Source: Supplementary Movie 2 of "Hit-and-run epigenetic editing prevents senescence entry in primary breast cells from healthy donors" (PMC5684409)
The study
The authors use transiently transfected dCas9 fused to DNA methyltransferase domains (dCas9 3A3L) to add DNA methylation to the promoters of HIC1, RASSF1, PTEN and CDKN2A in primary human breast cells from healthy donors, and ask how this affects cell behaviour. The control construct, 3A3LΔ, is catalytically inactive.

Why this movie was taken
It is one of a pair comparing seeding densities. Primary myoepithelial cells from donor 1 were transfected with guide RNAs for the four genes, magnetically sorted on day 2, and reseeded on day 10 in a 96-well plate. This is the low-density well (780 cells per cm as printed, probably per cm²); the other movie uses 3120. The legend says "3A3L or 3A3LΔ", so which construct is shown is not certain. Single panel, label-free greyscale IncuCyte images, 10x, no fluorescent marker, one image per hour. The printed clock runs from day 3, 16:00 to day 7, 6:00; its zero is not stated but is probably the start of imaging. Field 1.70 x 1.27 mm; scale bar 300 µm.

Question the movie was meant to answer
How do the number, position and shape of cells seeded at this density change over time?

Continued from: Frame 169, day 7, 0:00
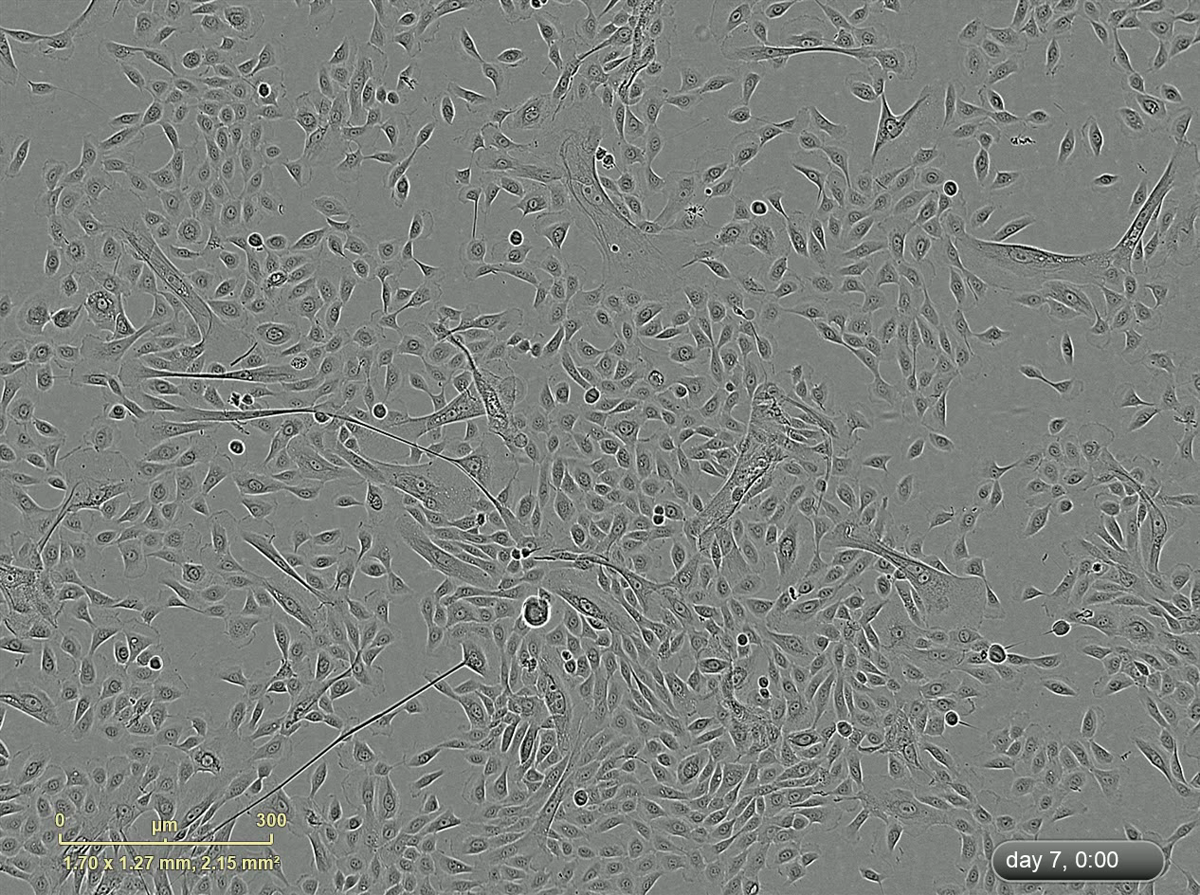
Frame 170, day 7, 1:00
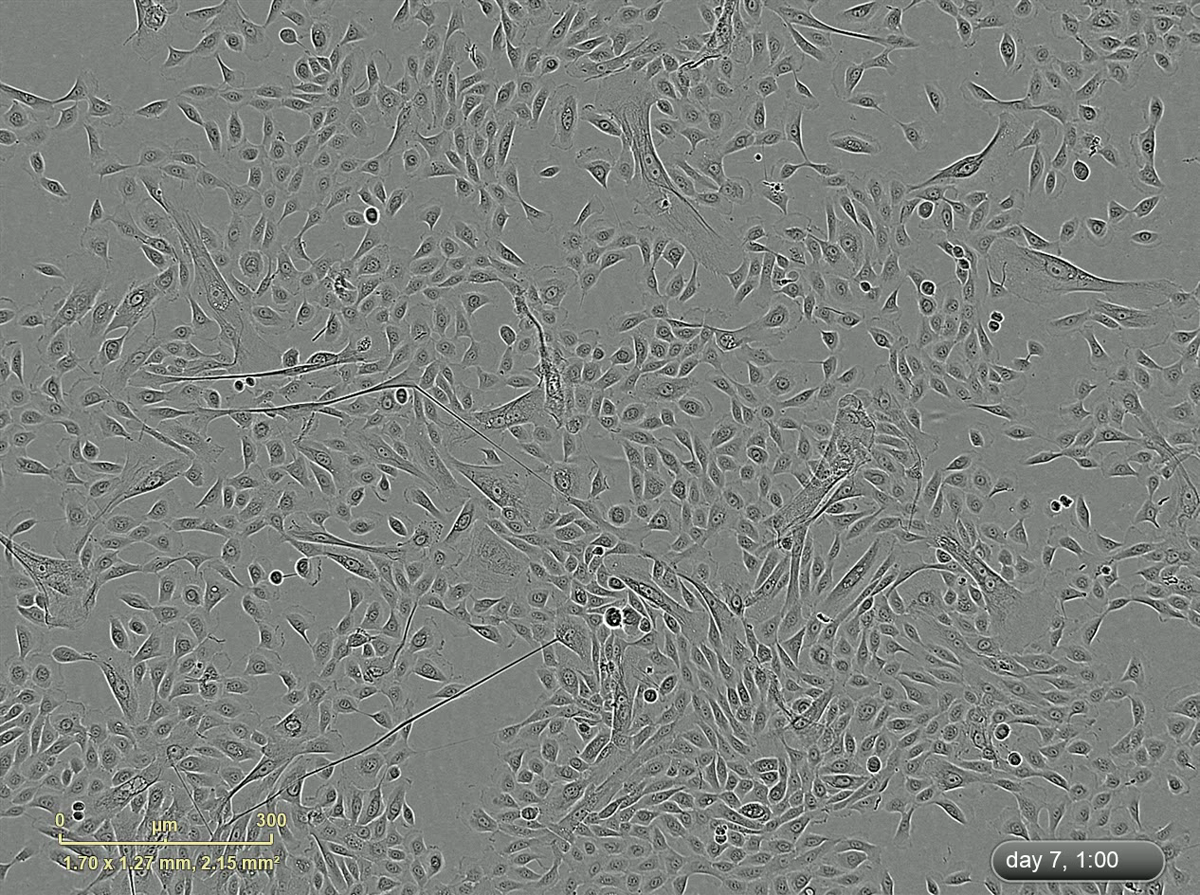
The large myoepithelial cell that rounded an hour ago has probably divided. Its 40 µm sphere gives way to a refractile sphere and a duller, rounded neighbour, each about 25 µm across, with a smaller round cell beside them. This fits late cytokinesis with uneven respreading, and it did not linger as a single sphere like the earlier giants that stayed round for hours. However, the smaller body could be a neighbour, a third product of an abnormal mitosis or a bleb, so a clean two-way division is not proven. Small cells keep cycling: most earlier doublets in the crowd have gone, presumably respread, and new ones appear elsewhere. Numbers are roughly 950.

The view shifts by about 0.07 mm, so changes in shape are more reliable than changes in position. The lower-left process stays taut while its cell body flattens into a granular, spread form, suggesting lamellipodial adhesion anchors its pulled end. Left of the crowd, another curved strand becomes straighter and thinner, consistent with rising tension.

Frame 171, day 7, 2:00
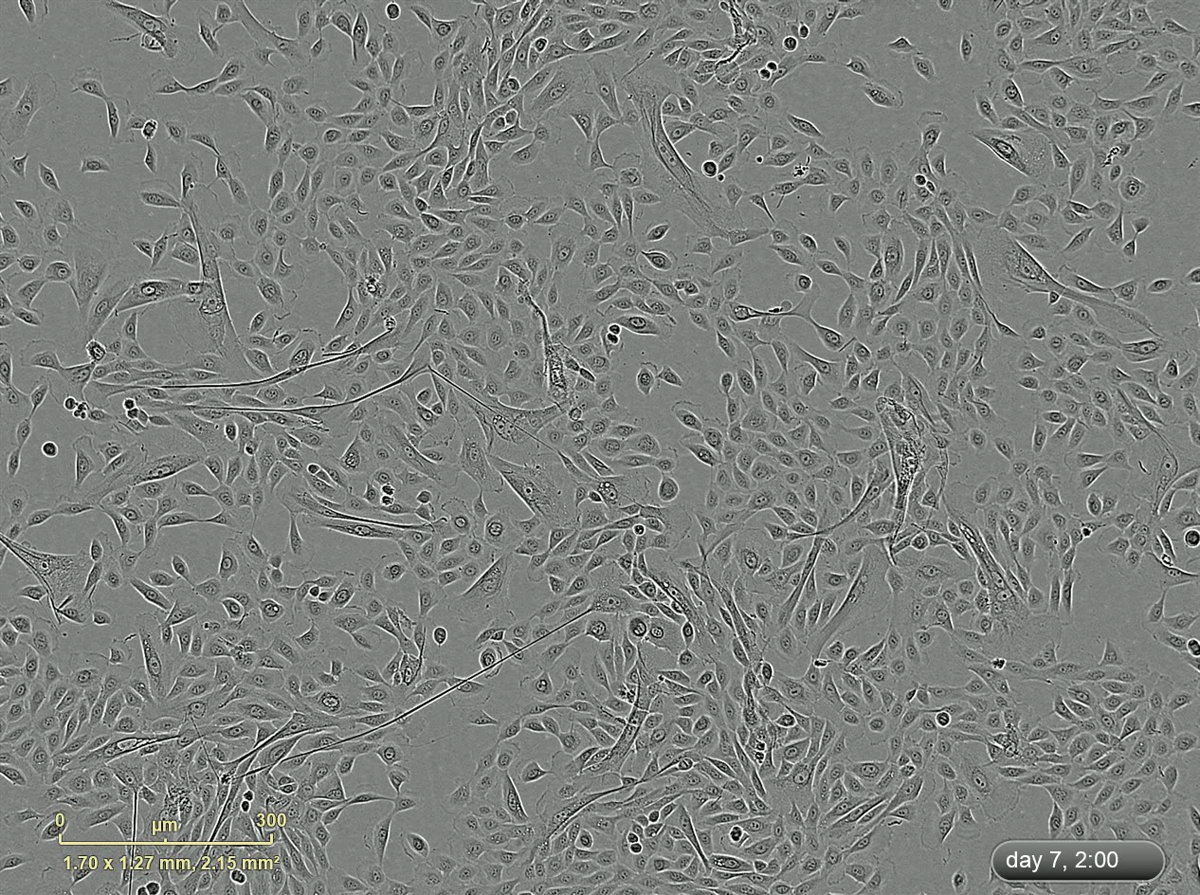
The large myoepithelial cell's division now looks more convincing. Near its refractile sphere and duller neighbour lie two close bodies with distinct nuclei, one still rounded and the other flattening into a broad margin, as expected of daughters respreading unevenly. A boundary between them is not clear, so failed cytokinesis leaving a binucleate cell remains possible, and the third small body cannot be assigned. Small cells keep dividing, with new refractile doublets and dark central bars, while numbers approach 1,000.

The vacuole-rich giant right of the crowd contracts from a broad sheet into a dense, narrow mass about 0.1 mm farther right, with a tapered strand extending behind it, probably by tail retraction. The upper-right spindle does the opposite, spreading into a granular disc, so the giants are again out of step. The long lower-left process stays taut as its upper anchoring cell moves away, probably stretching it. A gap opens among small cells at the centre, showing that crowding remains reversible.

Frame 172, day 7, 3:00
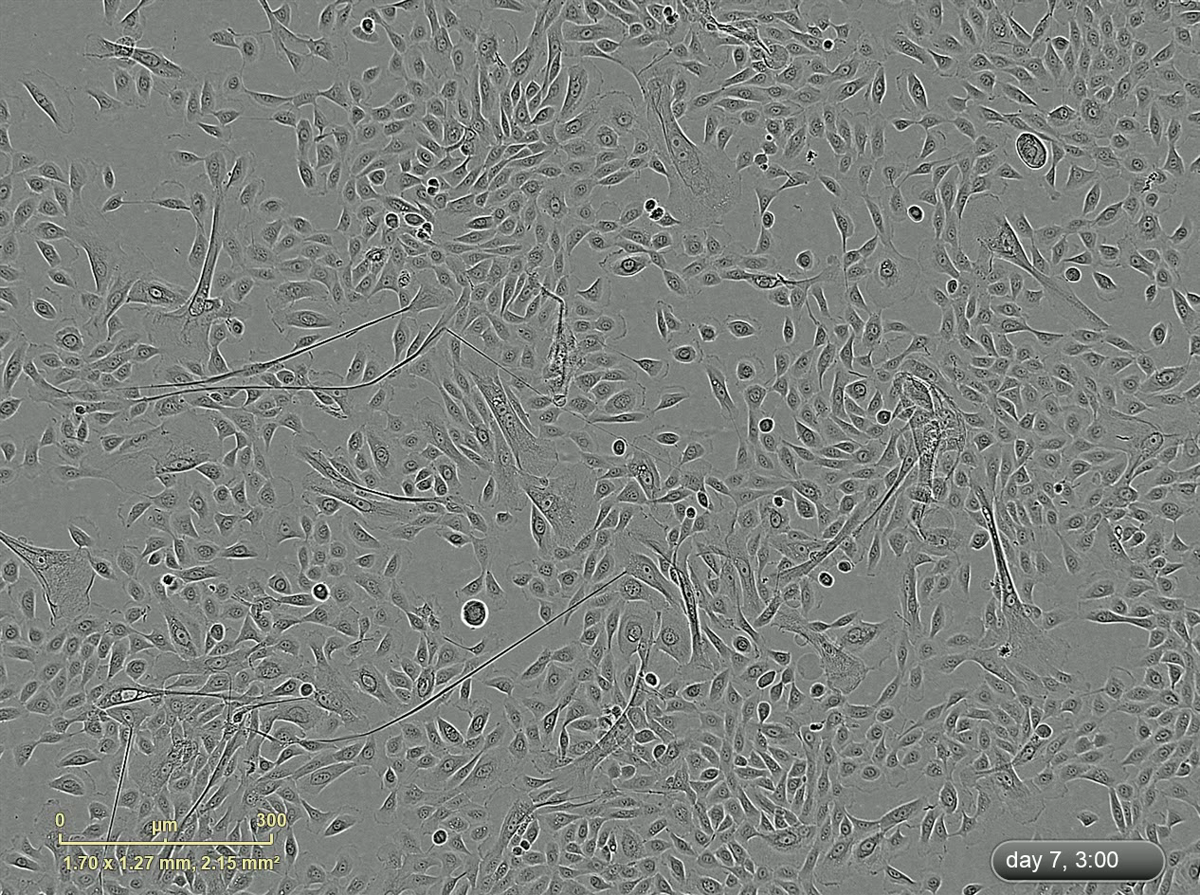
The large myoepithelial cell's division now looks complete. At its site, two broad cells lie side by side, each with its own nucleus and mostly distinct margins, their nuclei roughly 50 µm apart, so a binucleate product is much less likely.

Two other enlarged cells have rounded within the hour. Left of the central crowd, a refractile sphere about 40 µm across now lies close to where a broad, spread cell was, and at upper right the giant that had just spread into a granular disc is probably the new oval body, about 50 µm long. Both may be entering mitosis, but detachment or another stalled mitosis is possible. Many small rounded cells across the view suggest division continues; total numbers show no clear jump.

The vacuole-rich giant right of the crowd spreads again above its drawn-out tail, while the giant below it narrows into a taut spindle still anchored by a broad fan, probably through opposing adhesion and actomyosin tension.

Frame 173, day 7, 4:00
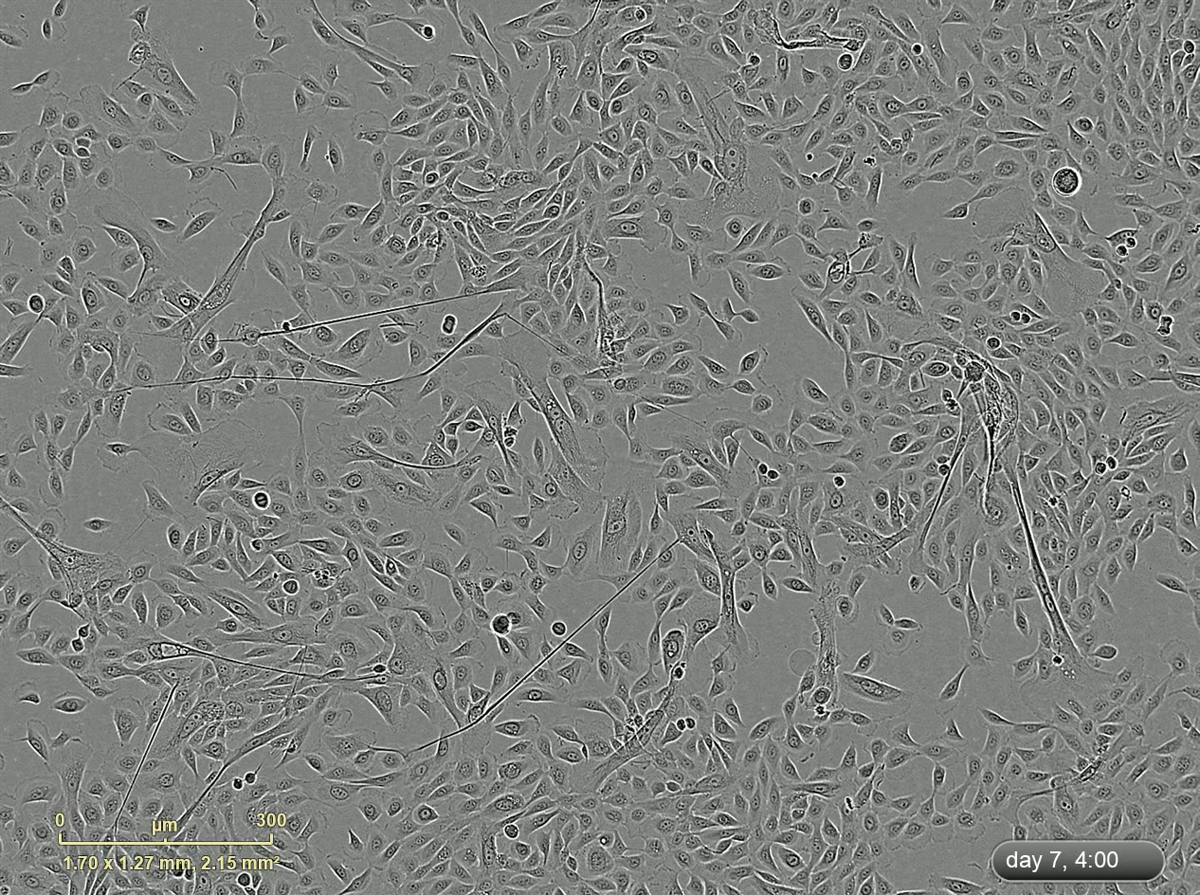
The large myoepithelial cell left of the central crowd has probably divided. Near its expected site, the 40 µm sphere gives way to a refractile sphere about 27 µm across touching a smaller, duller rounded body, much like the earlier large cell one hour after rounding. A third sphere about 80 µm away could be a neighbour or an extra product, so a two-way division is not proven. The upper-right giant has instead tightened from an oval into a sphere about 40 µm across, favouring mitotic entry, though detachment or stalling remains possible. Small cells still divide, several as doublets and one with a clear metaphase-like bar; numbers show no clear jump.

The view shifts by roughly 40 µm, so small displacements are unreliable. The narrow giant right of the crowd loses most of its anchoring fan and becomes a long spindle, probably as adhesions release under tension, while a giant at left carries a broad, thin lamella. At lower left, the vacuolated giant's process stretches to about 0.3 mm.

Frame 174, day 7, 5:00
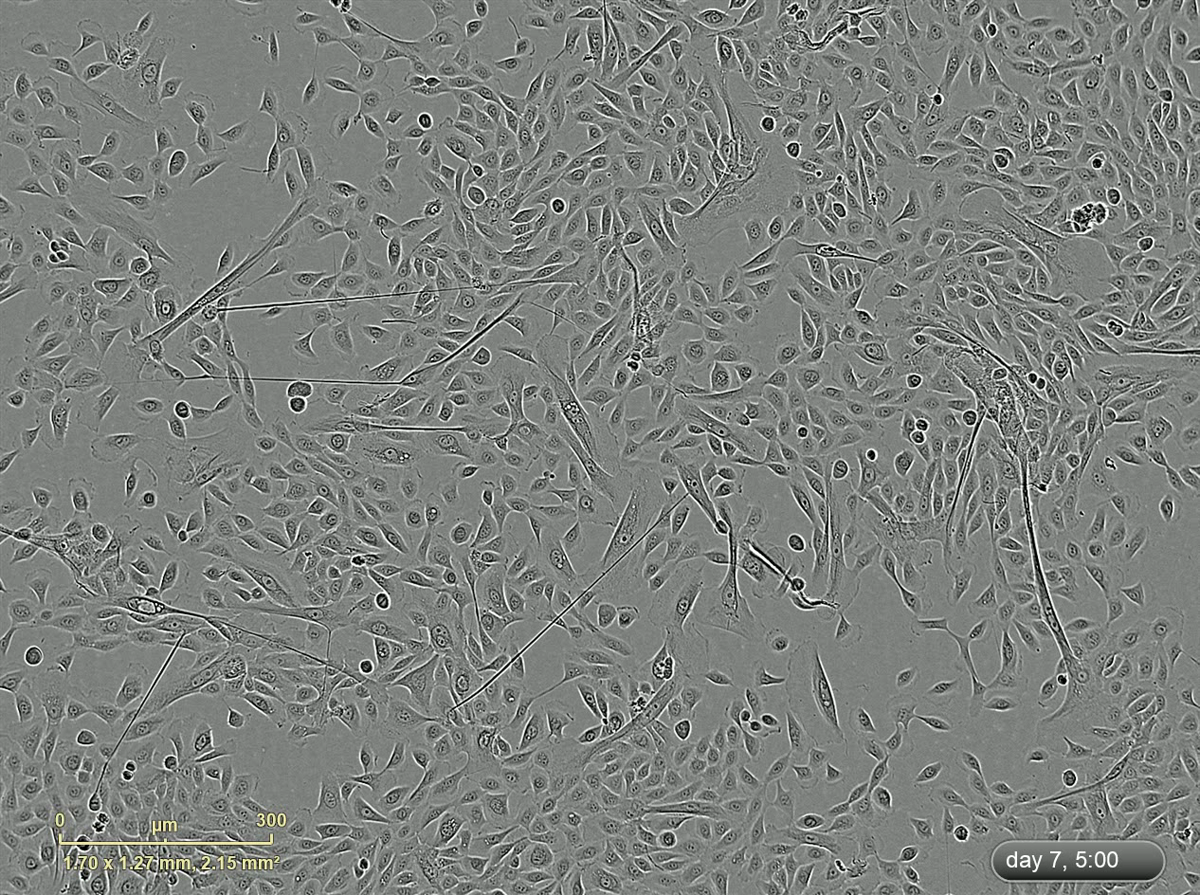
The giant at upper right is not dividing cleanly: an hour after tightening into a 40 µm sphere, it is a cluster of refractile blebs with no separate daughters. Blebbing signals strong cortical contraction. A stalled mitosis or death is possible, but so are a delayed division or respreading, as an earlier giant apparently managed.

Other enlarged cells seem to divide. At left, a stacked refractile doublet, each half roughly 25-30 µm across, has appeared where no sphere was seen an hour ago, as expected of brief mitosis. Where the large sphere and its duller partner sat left of the crowd, two flattened cells with separate nuclei now lie side by side, probably its daughters, although crowding leaves the match uncertain. Another pair, equal and still rounded, lies about 0.15 mm from that site and closer to the third, smaller sphere, so it more likely came from that cell. Small doublets persist, without a clear jump in numbers.

The diagonal strand straightens and loses its curved lower tail, probably as contraction takes up slack. Below the crowd's centre, a thick, refractile strand appears, probably a nearby giant collapsing into a narrow, contracted form.

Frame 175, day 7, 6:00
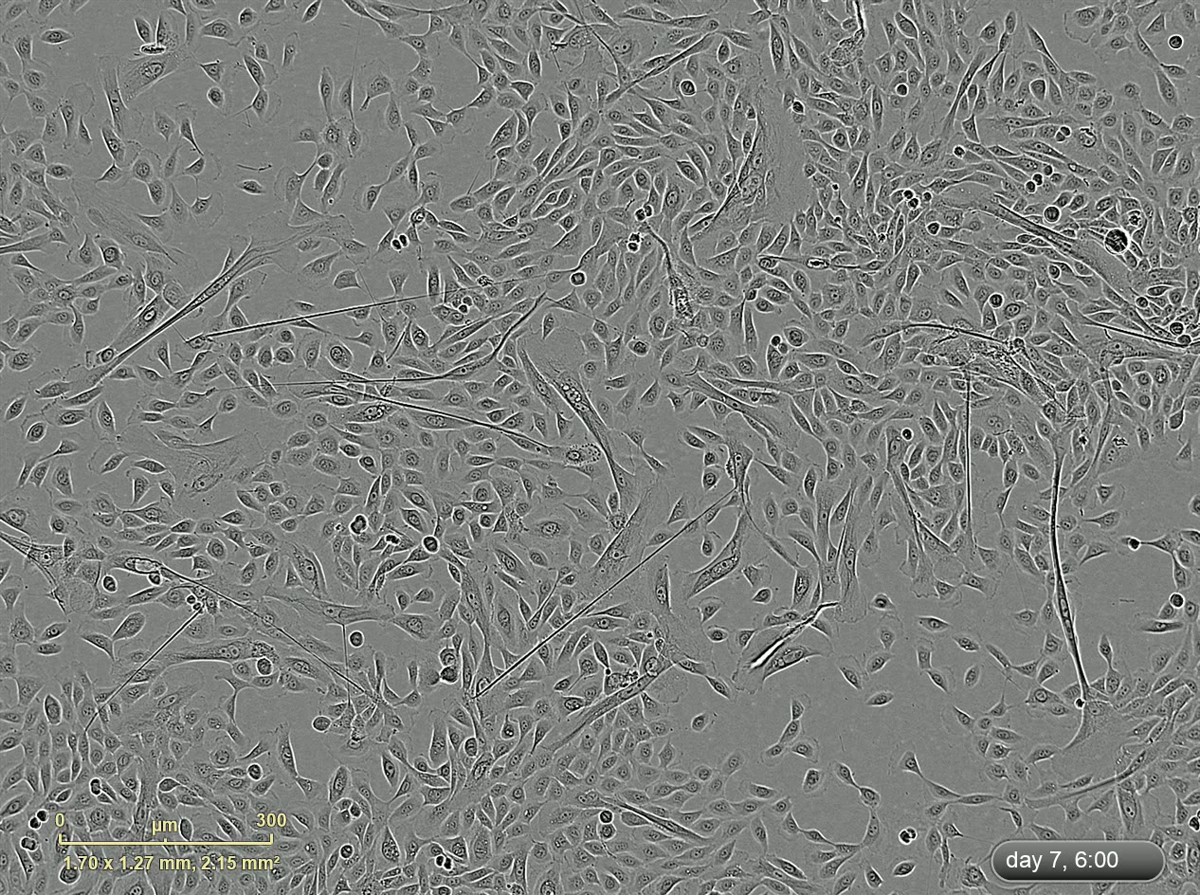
The giant at upper right has pulled its blebs back. Where a blebbing cluster lay an hour ago, there is now probably the same cell as one sphere nearly 40 µm across with a dark, uneven interior. That favours reversible cortical contraction over fragmentation, although the cell still shows no daughters and could yet divide, slip or die.

Other giants remain under tension. The forked process right of the crowd becomes a straight, thin filament of over 0.2 mm, while the thick refractile strand below the crowd's centre swings through roughly a right angle about one end, so it is probably a contracted cell losing adhesion at the other. The left stacked doublet is no longer recognisable, as expected if its daughters have respread, but crowding prevents tracing them.

Small cells still form doublets. Numbers have risen about eightfold over 86 hours, from roughly 120 to roughly 1,000, which is about three net doublings at near 28 hours each. Patches of bare substrate are left and division has not stopped; without a known construct, methylation cannot be credited.

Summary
Myoepithelial cells seeded sparsely keep cycling as long as growth restraints such as p16-RB do not arrest them, while integrin adhesion, lamellipodia and actomyosin tension move and reshape them. At day 3, 16:00, about 120 cells, mostly small and a few giant, share a largely bare surface. Numbers reach roughly 210-220 by day 5, 1:00, 750-800 by day 6, 20:00 and about 1,000 by day 7, 6:00. Small cells round up and form doublets that usually respread within an hour or two, as expected of mitosis. They join groups, align as a crowd around day 6, 10:00, then loosen within two hours, so contacts form and break rather than maturing into an epithelium. Giants alternate between broad discs and taut spindles, drawing out tethers up to about 0.6 mm. Some enlarged cells divide (day 4, 2:00-4:00; day 5, 2:00-4:00; day 6, 18:00-19:00; day 7, 0:00-3:00), whereas others round for hours or bleb. Patches of bare substrate remain at day 7, 6:00.

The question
The movie answers this for its own well. At this density, cells increase about eightfold in 86 hours, about three net doublings at near 28 hours each, without visible growth arrest of the population; only 20-25 cells were in the field at clock zero. Isolated cells become loose, shifting crowds with gaps. Most stay small spindles or polygons, while a giant minority persists. Day 3, 16:00; day 5, 23:00; day 6, 20:00; and day 7, 6:00 show this best. Counts are estimates, good to perhaps 10-15%, because cells cross the borders and the view jumps by about half a millimetre between 14:00 and 15:00 on day 6. In the companion high-density well, roughly 150 cells per field at clock zero gather into compact clumps within about 10-15 hours, and by day 1, 15:00 most have rounded or gone. This well passes that density by day 4, 3:00 and keeps growing, so crowding alone does not explain the difference; attachment, handling or cell state at reseeding could contribute. The uncertain construct prevents attributing growth to methylation, which neither movie measures.

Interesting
Enlarged cells had different mitotic fates. Several divided within about two hours; one stayed round for at least ten hours, blebbed, then probably respread without daughters (day 5, 12:00 to day 6, 10:00). Slippage could generate polyploid giants; in drug-arrested cancer lines it takes 12-30 hours on average (PMC3006339), so ten to twelve hours is plausible. I am fairly sure of the mixed outcomes, but unsure of slippage. Five-minute imaging with H2B and a cell-cycle reporter, then DNA-content and p16 staining, would test it.

Giants drew out long, taut tethers as they separated (day 4, 10:00-13:00; day 5, 23:00; day 7, 0:00). These could be slow-releasing tails or bridges left after cell contact or division. I am confident of tension, less so of origin. Membrane and actin or tubulin labels, laser cutting and myosin inhibition would distinguish them.

Small cells sometimes gathered around giants (day 5, 1:00), which could reflect adhesion, deposited matrix or secreted signals. This is tentative, since chance encounters may suffice. Tracking against randomised positions, cadherin blocking and giant-conditioned medium would test it.

